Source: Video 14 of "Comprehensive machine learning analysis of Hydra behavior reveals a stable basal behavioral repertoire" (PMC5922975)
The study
The authors film the small freshwater cnidarian Hydra vulgaris (AEP strain), extract shape and motion features from 5 s windows of video, and classify its behaviour both with classifiers trained on human labels and with an unsupervised method that places similar windows close together on a two-dimensional map (t-SNE).

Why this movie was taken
One polyp was filmed for 3 days and nights on a 12 h light/12 h dark cycle, between coverslips 100 µm apart, so that it moved mostly in two dimensions. The map of its behaviour was divided into regions, and this movie collects example windows from one region. Greyscale, no reporter described; the animal is bright on a darker background. Layout: 42 clips (6 rows by 7 columns) played together, differing in brightness and contrast; the black areas in panels are not explained. Printed clock 0.0 to 4.8 s, 25 frames, about 0.2 s apart. No scale bar.

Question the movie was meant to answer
What does the animal do in the windows the method grouped in this region, and how alike are they?

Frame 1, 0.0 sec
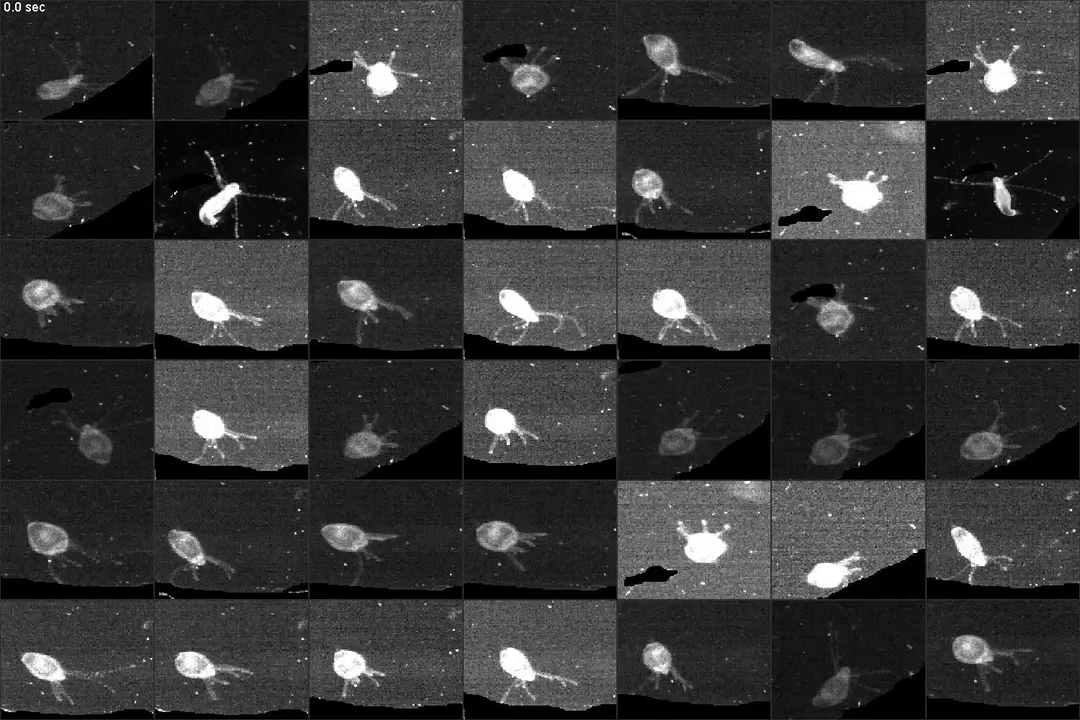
Hydra is a tube of two epithelial layers, ectoderm and endoderm, around a gut cavity, with a mouth and ring of tentacles at one end and an adhesive foot at the other. In these epitheliomuscular cells, ectodermal fibres run lengthwise and shorten the animal, while endodermal fibres run around it and, squeezing the enclosed fluid, help lengthen it. Diffuse nerve nets pace this; in other work, bursts of the contraction-burst network pull the column into a ball, and slower rhythmic activity accompanies elongation. The windows all come from one polyp over three days, so differences between clips reflect its state, not its genotype. The test is whether windows grouped by the method share one action.

At the start the polyp is already short in most clips: its column is an oval or near-sphere with tentacles projecting from one end, as expected with ectodermal muscle shortened, though a still frame cannot separate active contraction from its aftermath. Tentacles range from stubby, knob-tipped arms to long trailing threads, so they are not uniformly contracted. Several columns are more spindle-shaped, and two clips show a slender body with widely spread tentacles; these may be at an earlier stage of shortening, or simply a different behaviour.

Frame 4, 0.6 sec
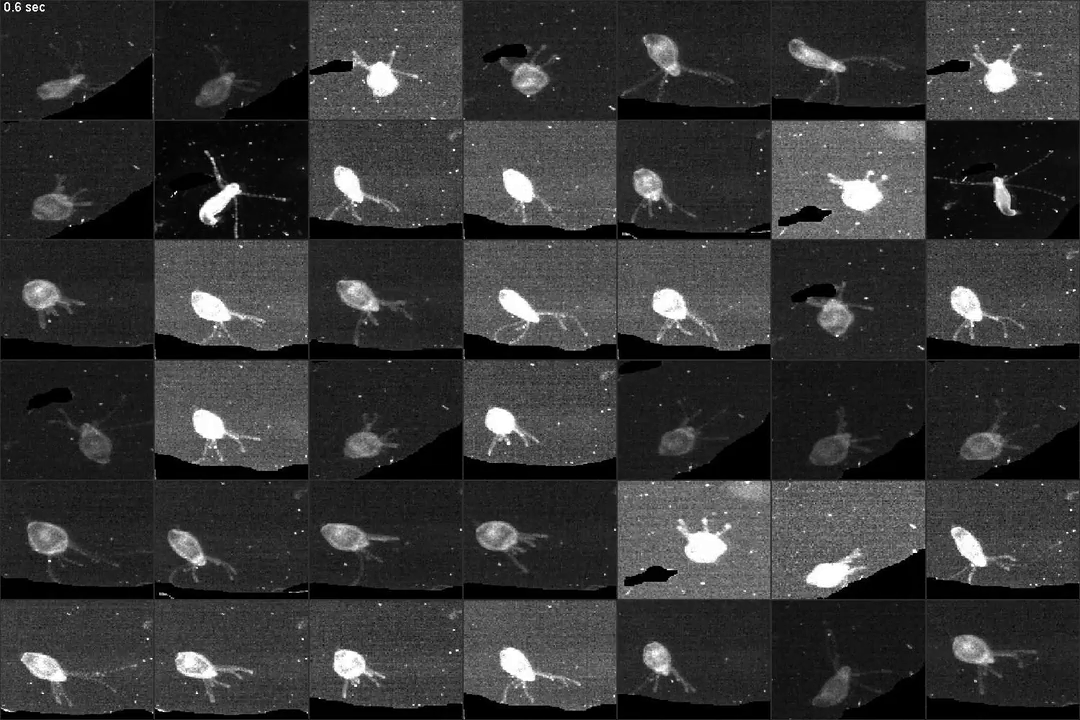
The polyp is already lengthening in most windows, though so gradually that a single 0.6 s step is easy to miss. In 38 of the 42 clips the column grows longer and narrower together, typically by about 2% in length and 3% in width. The change is clearest, about 6% in length, in a polyp whose short arms are bunched together. This fits ectodermal fibres letting go after an earlier contraction, with the stretched wall recoiling or endodermal fibres squeezing the gut fluid; no signal here reports either muscle. Tilting between the coverslips could lengthen the outline, but would not narrow it at the same time.

The tentacles move too. In one clip with an oval column, two overlapping arms separate over about 0.4 s while the column behind them narrows slightly. Such bending probably comes from ectodermal fibres shortening along one side of an arm.

The two slender, wide-armed polyps hold their shape. They are therefore not shortening, which weakens the idea that they are at an earlier stage of one contraction, although 0.6 s is too brief to exclude it.

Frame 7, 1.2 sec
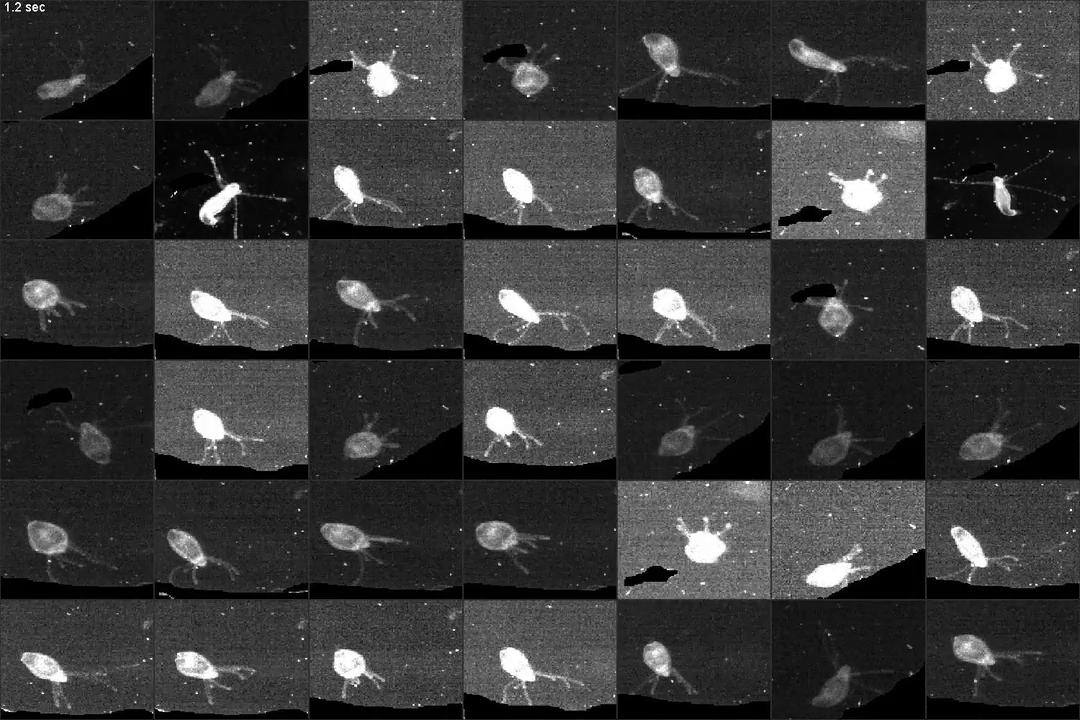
The polyp keeps letting go of its short shape, and now almost everywhere: 40 of 42 columns lengthen and narrow again, by about 3% each. The largest change is in a rounded column that gains about 8% in length and loses as much in width, turning oval as its arms reach further out. In a near-spherical one, the end away from the tentacles draws out step by step, so the column becomes diamond-shaped.

Because the columns change in the same direction in two successive steps, a turn between the coverslips is now a poor explanation. Relaxation of longitudinal ectodermal fibres is the simplest one. Endodermal squeezing may add to it, but in other work the two layers can also be active together during sustained contractions (PMC7452734), so an antagonist role for the endoderm at this moment is a guess.

One round column with stubby arms has not begun to lengthen, and the clearer of the two slender polyps keeps its form. The windows share a direction of change, but not the same starting point.

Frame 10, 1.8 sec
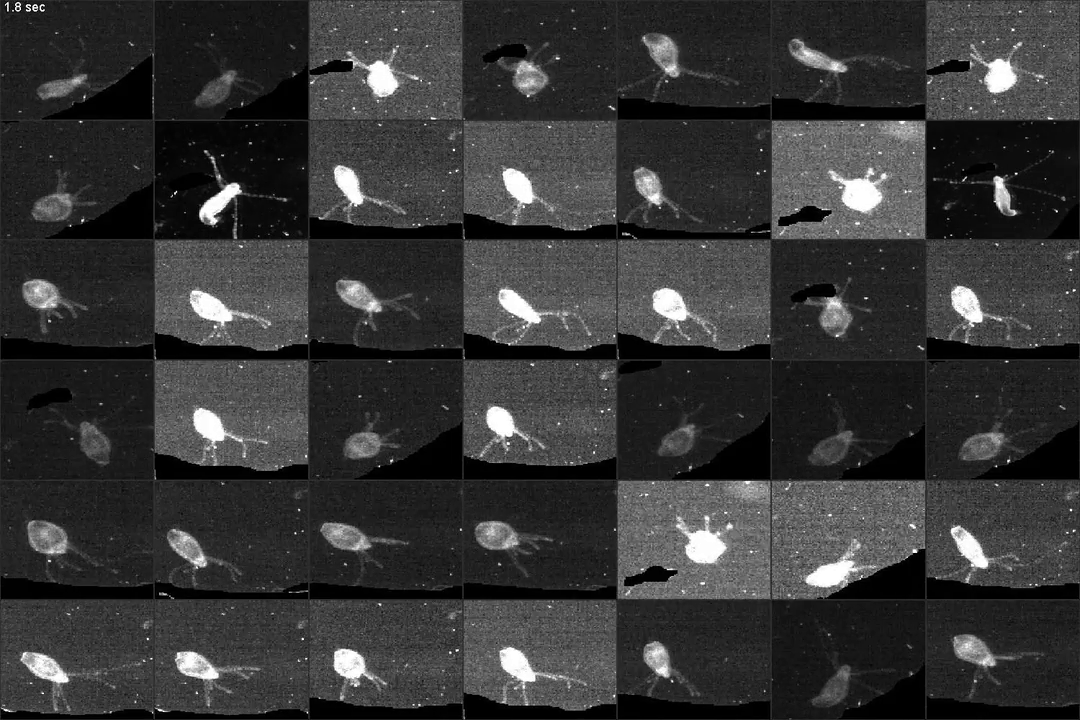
The polyp continues to elongate: 41 of 42 columns become longer and narrower over this interval, again by about 3%. Two columns that began nearly round each gain about 7% in length and turn oval, and their arms grow longer and spread apart as they do so. The diamond-shaped column keeps narrowing, by about 5%, while its length holds; its head lies beside a black area of the image, so part of its outline may be hidden.

Longitudinal relaxation in the column and in the arms therefore seems to run together, as expected if ectodermal fibres throughout the polyp are released at about the same time. Recoil of the stretched wall, or circular endodermal fibres pressing on the gut fluid, would turn that release into length. The nerve and muscle activity behind it is not visible.

The two slender polyps still change little. They are probably near the long end of the cycle, with less shortening left to undo.

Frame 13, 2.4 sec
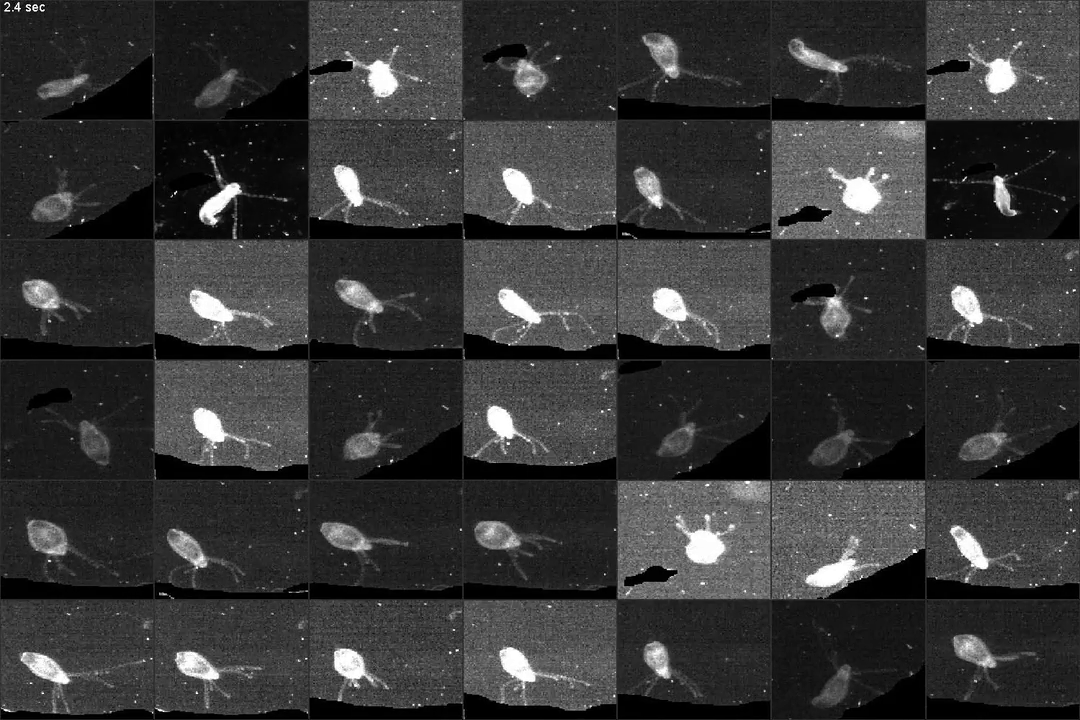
The polyp is now clearly longer than when the windows began. Forty of 42 columns lengthen and narrow again between 1.8 and 2.4 s, so that by mid-window the typical column is about 8% longer and 14% narrower than at 0.0 s. Their projected area has changed far less than their shape, as expected of a fluid-filled body held between two coverslips: what it gains in length it gives up in width. The polyps with stubby, knob-tipped arms join in, drawing out along the head-foot axis while their arms lengthen a little.

No column gives the quick pull of a contraction pulse. In other work, contractions driven by the body's motor neurons began several seconds apart (PMC8144215), so these windows could follow a finished burst or fall in a gap between pulses; a few seconds cannot separate the two.

Many clips show the polyp in nearly the same orientation and surroundings. Some windows therefore probably come from the same episodes, which would make them look alike beyond sharing a behaviour.

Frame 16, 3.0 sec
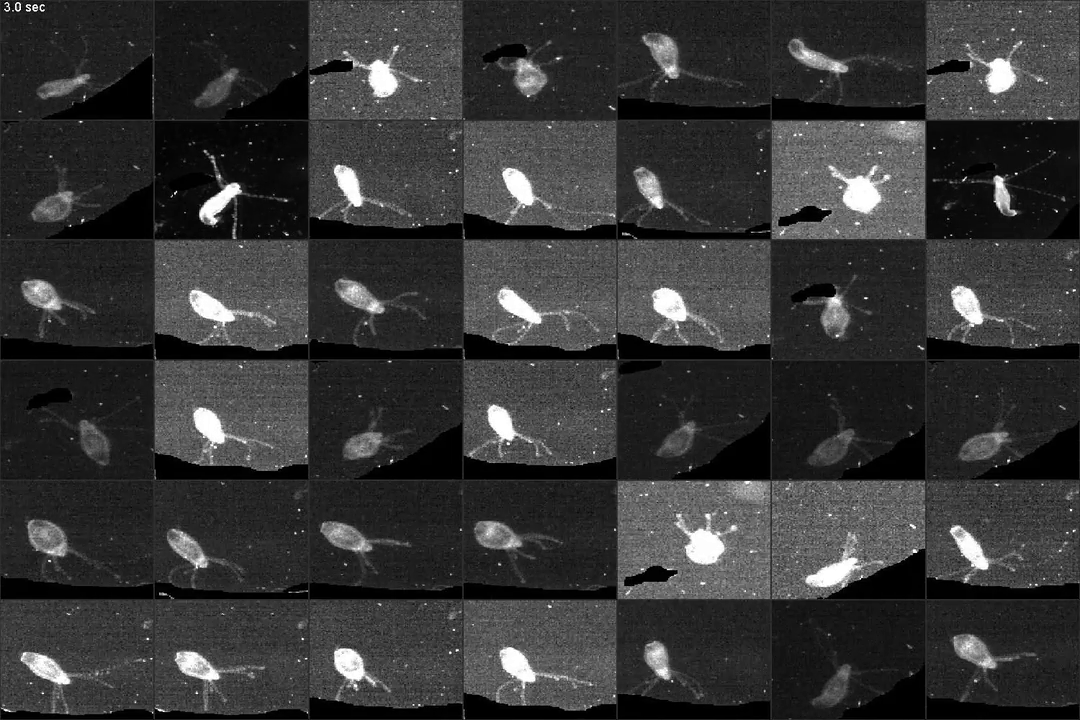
The polyp goes on elongating, but the clips are now visibly at different points in it. Two round columns that had barely changed during the first second lengthen quickly, by about 5 to 7% between 2.4 and 3.0 s, and the head end of each is drawn out into a narrow neck. A column that had been drawing out since about 1 s keeps the same fast pace, while many others gain only 2%. Some polyps thus probably entered their window while still held short, and others with relaxation well under way.

The less saturated clips add a view of the interior. The column has a brighter rim, probably the double-layered wall, around a less even interior, and the tissue near the tentacles brightens as it narrows, perhaps because the wall is gathered there. No travelling constriction is apparent, so this looks like a shape change of the whole column and not the peristalsis-like waves that mix gut contents in other work, although slow or weak movement would be missed in 0.6 s.

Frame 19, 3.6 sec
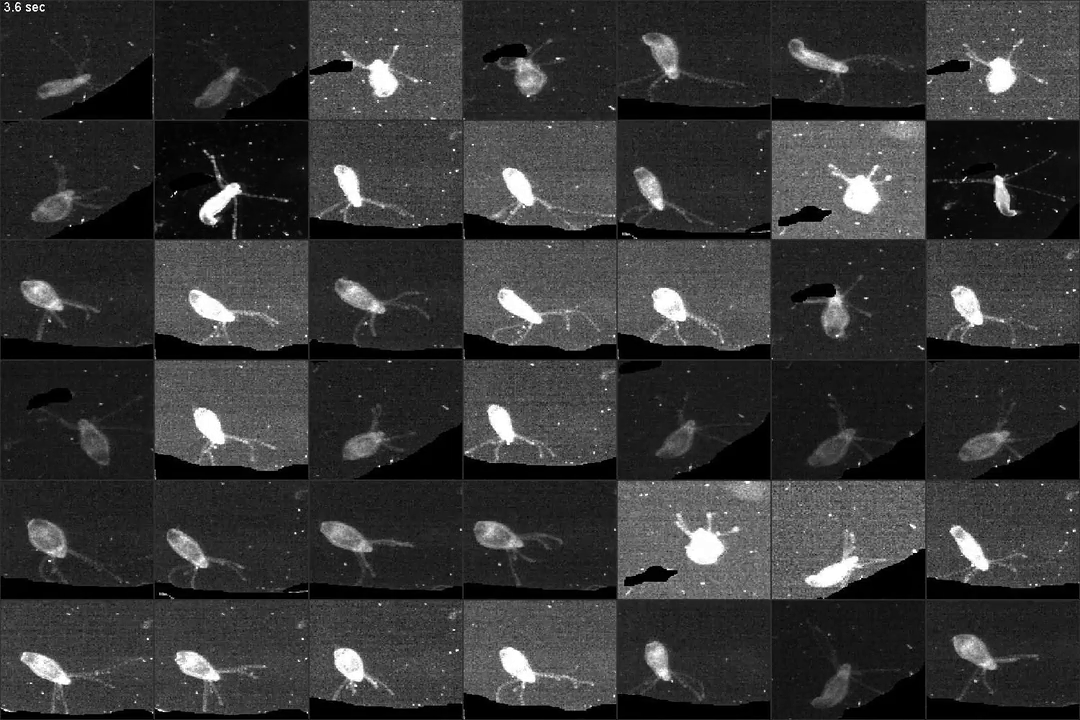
The polyp is still elongating: 38 of 42 columns lengthen and narrow between 3.0 and 3.6 s, the fastest by 6 to 8%. A column that drew out early has stopped gaining length and only narrows a little, so it may be approaching its relaxed length.

Lengthening is not always straight. In one polyp the end away from the tentacles has curled gradually as the column narrowed and now forms a hook, with the foot staying almost in place. A held foot with uneven relaxation on the two sides could do this. The two slender polyps already had hooked foot ends and keep them without tightening, so a hook may simply be how a longer column lies here.

The arms stay directed outward and none sweeps in to the mouth, so the writhing and curling of a feeding response is unlikely; small mouth movements would not be resolved. In one polyp with an oval column, however, a long arm thickens and blurs by 3.6 s. It is probably being drawn back, against the general trend of arms extending.

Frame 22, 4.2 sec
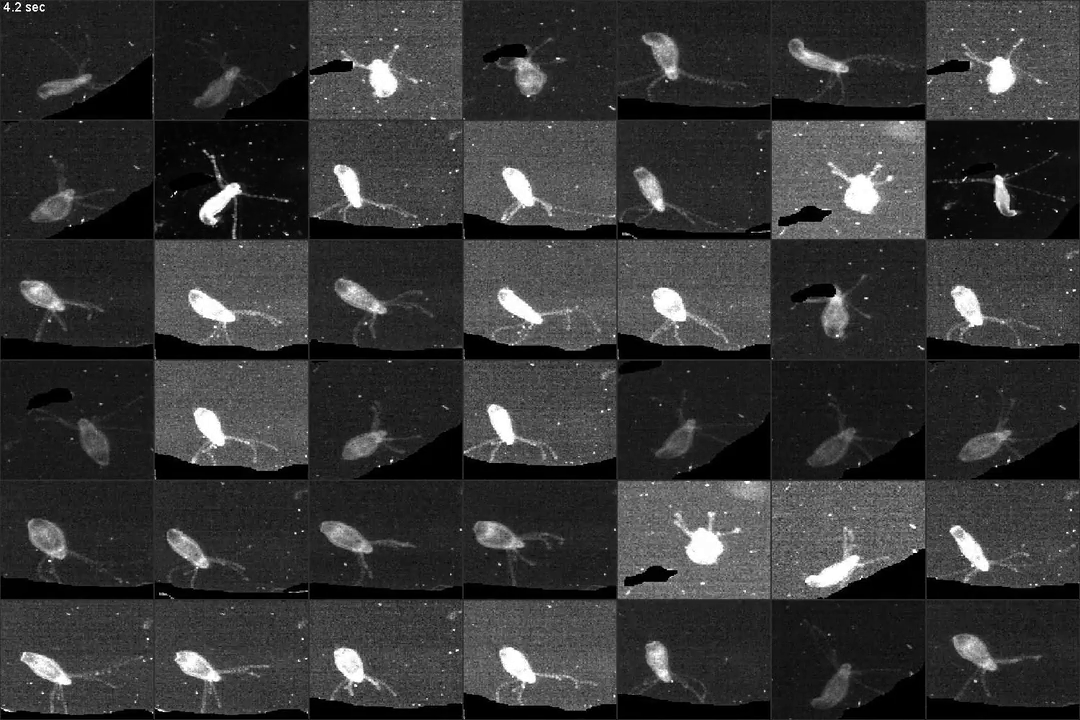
One polyp starts to pull in its tentacles while its column is still lengthening. In the clip where an arm had thickened, another long arm draws back between 3.8 and 4.2 s to about half its visible length and ends as a short hook, and the arms on the other side become short and club-like. The column gains about 4% in length over the same 0.6 s, so the two parts are moving in opposite directions. Ectodermal fibres of the arms can therefore shorten while those of the column do not yet. In other work, neurons at the tentacle bases and neck fire ahead of the body's motor circuit at the start of a contraction, more readily in bright light (PMC8144215); a similar head-first start is possible here, but no neurons are seen.

Elsewhere elongation goes on, a little more slowly: 38 of 42 columns lengthen and narrow, typically by about 2%. The formerly diamond-shaped column becomes pear-shaped, and a late-starting round one gains about 7%.

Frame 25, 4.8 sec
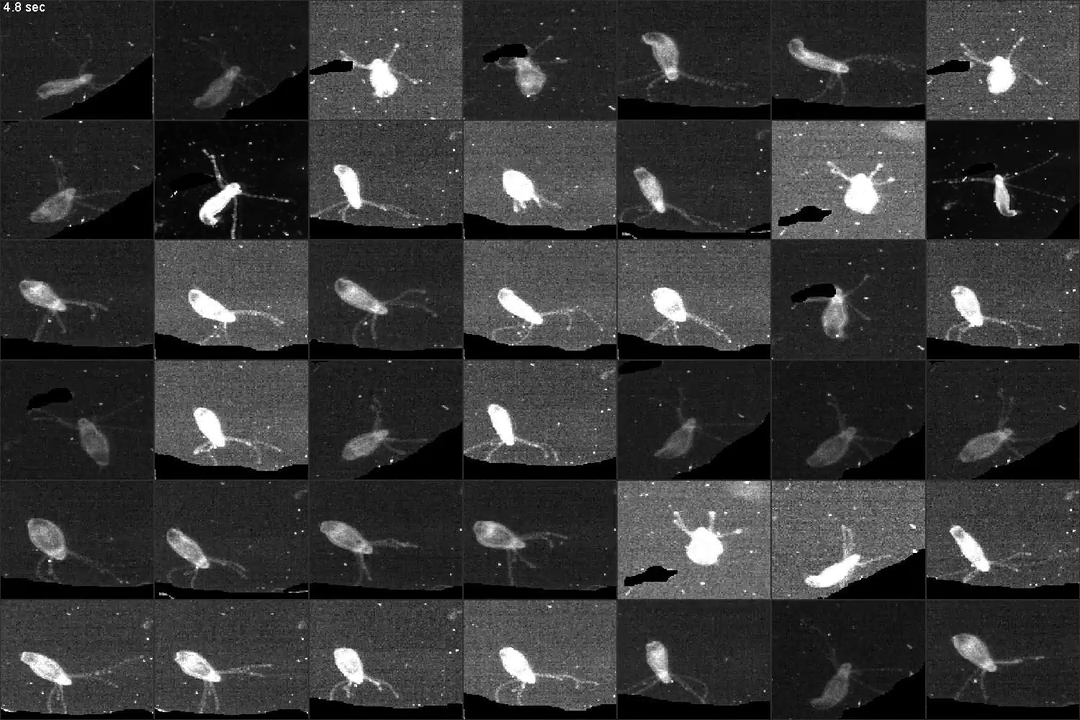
The polyp that had begun to pull in its arms now contracts its column as well, while most others keep elongating. The column starts to shorten by 4.4 s and by 4.8 s has lost about 15% of its length and gained nearly 30% in width, so within about 0.6 s it undoes most of the lengthening of the previous four seconds. Most of its arms are stubs by then, though one thin arm still trails.

Such speed fits ectodermal fibres shortening together along the column, with the enclosed gut fluid making it bulge. The arms led and the column followed, which suggests that the contraction signal began or acted first near the head. In other work, contraction bursts are rapid series of strong ectodermal contractions (PMC3882753); one pull cannot show whether this belongs to a burst. Nothing visible touches the polyp, so the contraction may be spontaneous, but an unseen disturbance is possible.

In the remaining clips the columns gain only about 1% more, less than in any earlier step, so many are probably nearing the end of this relaxation. The hooked polyp keeps its curved foot end.

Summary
*Hydra*'s two muscle layers work against an enclosed gut fluid: ectodermal fibres shorten the column, while ectodermal relaxation and endodermal circular fibres let it lengthen. The common action is elongation from a contracted shape. At 0.0 s most columns are round or oval, many with short tentacles, as after a contraction. From the first interval on, nearly every column lengthens and narrows, by about 2 to 3% per 0.6 s, so that the typical one ends about 17% longer and 17% narrower. The head end advances much more than the foot end, and in most clips the tentacles extend too. Ectodermal relaxation, probably helped by elastic recoil or endodermal squeezing, would explain this; neither muscle layer is reported. The stubby-armed polyps take part, and two slender polyps change least. One polyp reverses: its arms shorten from about 3.6 s while its column still lengthens, and the column then rounds up between 4.2 and 4.8 s.

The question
The movie answers clearly what the polyp mostly does: it elongates quickly for a *Hydra*, from a contracted shape. Comparing 0.0 with 2.4 and 4.8 s shows this best. The windows are alike in direction: 40 of 42 columns become both longer and narrower by more than 5%. They differ in starting shape, amount (about 10 to 30% in most) and timing, since a few round columns wait about a second before drawing out. Exceptions are one slender polyp that holds its length and the window ending in a contraction. Repeated surroundings suggest that some windows come from nearby times, so they are not independent. Companion movies help to place this region: in the silent and slow elongation examples typical column length does not change measurably over the same 4.8 s, whereas the inter-contraction elongation examples lengthen about as much as these. Pace thus separates this region from the first two; what separates it from the third cannot be judged from column length alone.

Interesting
1. Column and tentacles usually extend together after starting short. Their muscles may be released as one shared contraction signal ends. I am moderately confident that they go together, not of the cause, because the amounts agree only loosely from clip to clip. Calcium imaging of neurons and of each muscle layer, with length tracking, could separate passive relaxation from active endodermal squeezing.

2. In the polyp that contracts again, the tentacles shorten about half a second before the column. This could be a signal starting near the head, or arms that simply respond sooner, and the event could be one pulse of a continuing burst, with elongation filling the pauses. The order is clear in this one clip; its cause and its place in a burst are guesses. Longer footage around this window, with imaging of the contraction-burst network and of neurons at the tentacle bases, would test it.

3. In a few elongating polyps the end away from the tentacles curves, in one from a slight bend to a clear hook by 4.8 s while the foot stays almost in place. Uneven relaxation around the column, or a foot held by adhesion or the coverslips, could bend it. The elongated polyps in the slow elongation examples often have curved foot ends, so it may be a return to the usual extended posture. I have low confidence in the cause. Filming polyps in deeper chambers and imaging muscle calcium on both sides would help.

